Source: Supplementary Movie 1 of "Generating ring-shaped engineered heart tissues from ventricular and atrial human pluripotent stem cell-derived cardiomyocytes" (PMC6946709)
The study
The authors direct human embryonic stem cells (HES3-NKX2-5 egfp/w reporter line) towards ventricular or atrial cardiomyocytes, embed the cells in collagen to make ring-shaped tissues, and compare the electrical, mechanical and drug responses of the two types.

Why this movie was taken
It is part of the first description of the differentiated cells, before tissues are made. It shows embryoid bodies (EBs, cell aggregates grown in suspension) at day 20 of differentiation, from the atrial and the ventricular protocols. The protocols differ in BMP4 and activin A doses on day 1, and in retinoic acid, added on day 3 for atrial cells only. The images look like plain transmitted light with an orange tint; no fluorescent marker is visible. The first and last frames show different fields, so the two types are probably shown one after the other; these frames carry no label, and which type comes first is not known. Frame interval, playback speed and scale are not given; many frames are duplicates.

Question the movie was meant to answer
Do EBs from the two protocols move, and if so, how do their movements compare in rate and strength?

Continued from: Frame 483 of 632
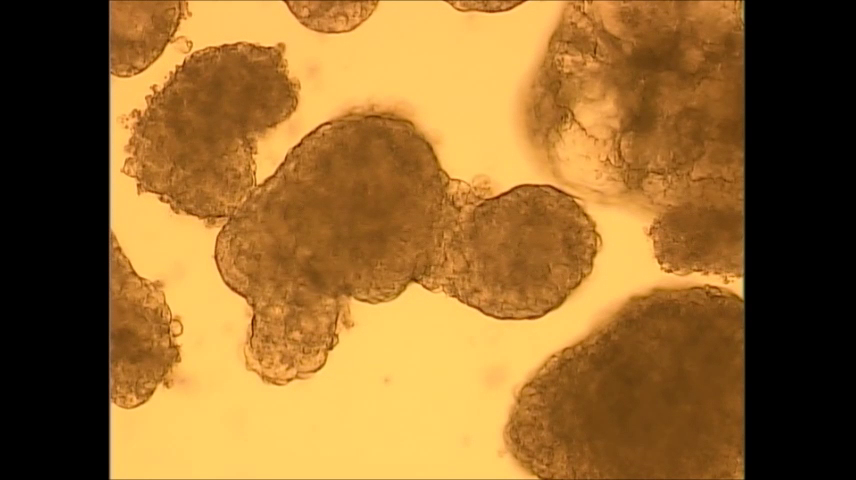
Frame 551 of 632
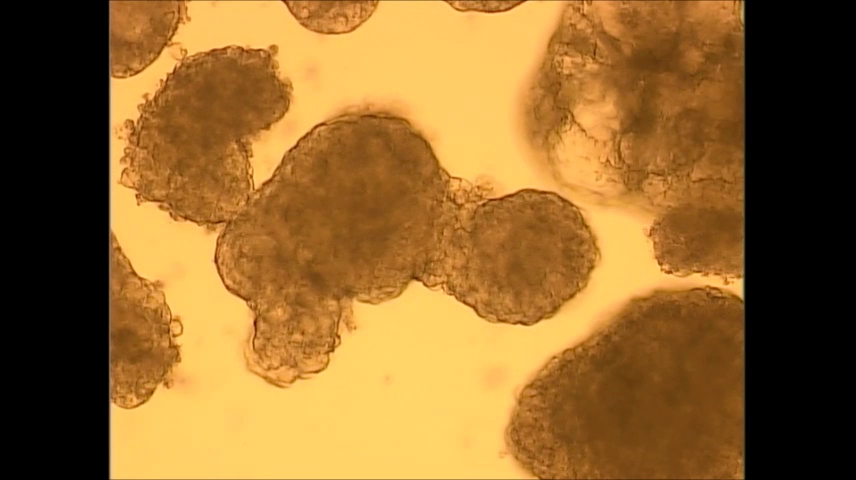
The connected ventricular cluster contracts again after a long diastole, so this is repeated beating rather than one chance disturbance. Its outlines hold through about frame 543. By 551 the ragged aggregate has turned about its contact, free lobe inward and lower border outward, the round body has swung as before, and the paler lobe's neck has shifted sideways. This repeats the first beat's pattern and size, so the same muscle probably shortens each time.

The round body turns by roughly 7° and keeps nearly the same diameter, so most of its movement is a swing about the bridge. Its rim is clearly scalloped, as if a surface layer buckles; that could hint at muscle of its own, perhaps coupled through the bridge, or at twisting by the central mass. The central mass's inner texture changes while its upper contour barely moves, and the nearby speck shifts slightly the opposite way to the round body, which argues against drift.

Onsets in this cluster lie about 133 frames apart, nearly three times the interval of the central atrial body, and no beat of the cluster occurred between them. Slower ventricular pacemaking is therefore better supported, though from one interval and assuming equal playback speed.

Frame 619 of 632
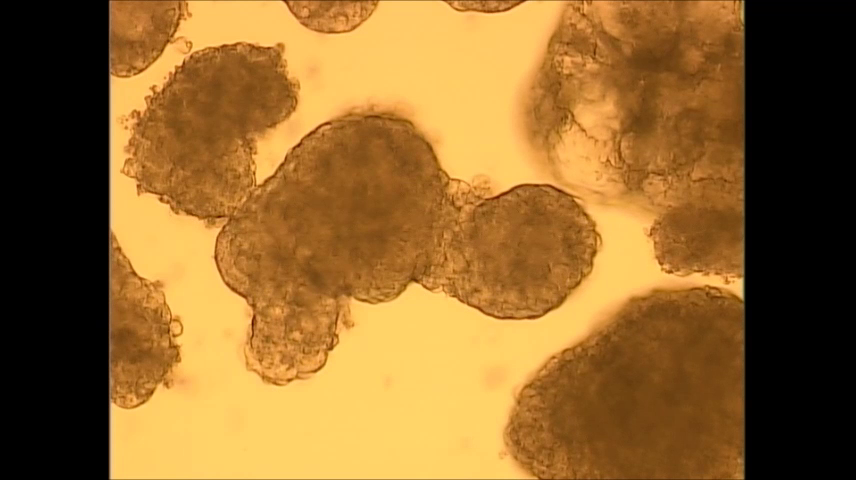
The connected ventricular cluster relaxes and returns to diastole, completing a second contraction cycle. By frame 562 the round body has swung most of the way back and its scalloped lower rim has smoothed, while the ragged aggregate's free lobe has moved outward and the paler lobe has shifted back. Little remains to recover by 574, and the cluster then holds its shape through 619. The wrinkling was therefore reversible, as expected if calcium clearance releases crossbridges and elastic tissue recoils, though it still does not show whether the round body has muscle of its own.

Other aggregates move during this time. The cystic mass repeats its upward pull at about frames 553–567, roughly 96 frames after its last one. The dense aggregate shifts toward the cluster at 577–587, as it did just before the cluster's first beat, and then away at about 605–617, this time with the small ragged aggregate and the cystic mass. Only some of these need be active beats, since bodies moving together may be pulled by tissue outside the view. They do show that the quiet cluster is not the only rhythm here.

The cluster's quiet fits a slow pacemaker: at its 133-frame spacing, the next beat would fall beyond the movie's end. If both clips play at the same speed, ventricular bodies beat less often than the atrial ones. Strength remains unresolved, because swinging at contacts, tissue size and unknown scale all affect visible movement.

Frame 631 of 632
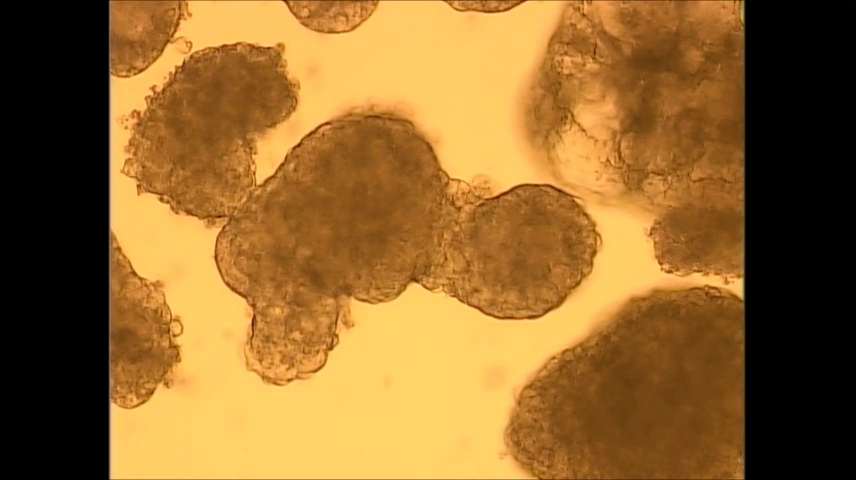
The ventricular cluster stays in diastole to the end of the recording: the round body, the bridge, the paler lobe and the ragged aggregate all keep their relaxed shapes. The dense and cystic bodies have almost finished recoiling and only creep toward rest. More than 80 frames have now passed since the cluster's second contraction began, well beyond the central atrial interval of 47, so a slow pacemaker remains the best reading. In its cells, membrane potential is probably still drifting toward threshold while cytosolic calcium stays low.

On the movie's question, aggregates in both clips move spontaneously and reversibly. If playback speeds match, the atrial bodies, at about 46–60 frames per beat, beat roughly two to three times as often as the ventricular cluster (about 133) and the cystic mass (about 96), as other work on retinoic acid-treated EBs would predict (PMC4403042). That rests on three bodies in the first clip and one interval each for the ventricular ones. Which type contracts more strongly stays unresolved, because visible displacement also depends on size, muscle content and contacts.

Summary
At day 20 these embryoid bodies behave as self-paced muscle. Known physiology suggests that pacemaker-like cells drift to threshold, gap junctions spread the action potential, and calcium triggers sarcomere shortening; the movie shows only the resulting movement. The first clip is titled as atrial EBs. Its central body shortened along its length and bent near frames 109, 156, 203 and 248. Each beat largely reversed within about ten frames and was followed by rest. A smaller neighbour twitched at about frames 101, 161, 219 and 265, relaxing more slowly than it shortened. A third aggregate, against the far pole, twitched weakly at about 127, 173, 219 and 264. The whole field also drifted slowly, so local deformation is the better evidence of contraction.

A title from frame 275 announced spontaneously contracting ventricular EBs. In that field a connected cluster turned and swung from about frame 411, peaked at 417–419, largely recovered by 438, rested, then repeated the movement from about 544 and recovered by about 574. It stayed at rest through 631. Other bodies moved at different times: a cystic mass from about 457 and 553, and a dense aggregate at about 407, 461, 577 and 605, in two alternating directions, so some of its movements may be passive pulls.

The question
The movie answers it partly. Bodies from both protocols clearly move repeatedly and reversibly, without visible stimulation. Atrial bodies beat about every 46–47 frames (central body and the aggregate at its far pole) or 47–60 (smaller neighbour). The ventricular cluster's two beats began about 133 frames apart, and the cystic mass's two about 96. If playback speeds match, the atrial bodies beat roughly two to three times as often, which agrees with faster beating of retinoic acid-treated EBs elsewhere (PMC4403042). The central atrial contraction was also briefer, five or six frames at half extent against about ten in the ventricular central mass, but the smaller atrial neighbour took about ten as well. All this rests on few bodies and single ventricular intervals. Strength is not resolved: scale is unknown, and body size, muscle content, tilting and swinging at contacts all change how far tissue visibly moves. In engineered tissues elsewhere, atrial-like muscle makes less force (PMC6294072).

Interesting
First, bodies within one field keep separate rhythms in both clips. In the atrial field the smaller neighbour is irregular (about 60, 57 and 47 frames), while the aggregate against the far pole keeps almost the central body's period, about 17 frames behind it. The first may have few or immature leading cells; the second may be coincidence or coupling through contact. I am fairly confident of separate pacemakers, less so of the causes. Isolating each body for calcium imaging, then staining for HCN4, would test both.

Second, the ventricular round body swings by roughly 7° with the central mass, keeping nearly the same diameter while its rim scallops (415, 551), then smooths. The loose-celled bridge may couple them electrically, or only pull; the near-constant diameter leans toward pulling. I am unsure. Calcium or voltage imaging before and after cutting the bridge, with connexin-43 staining, would distinguish these.

Third, in the first clip's central body, a translucent strip opens beneath a taut flank covering at each beat. This suggests a thin, non-muscle layer loosely attached to contracting muscle. I am moderately confident of the mechanics, not of the cell type. Sections stained for troponin T, epithelial and fibroblast markers would test it.

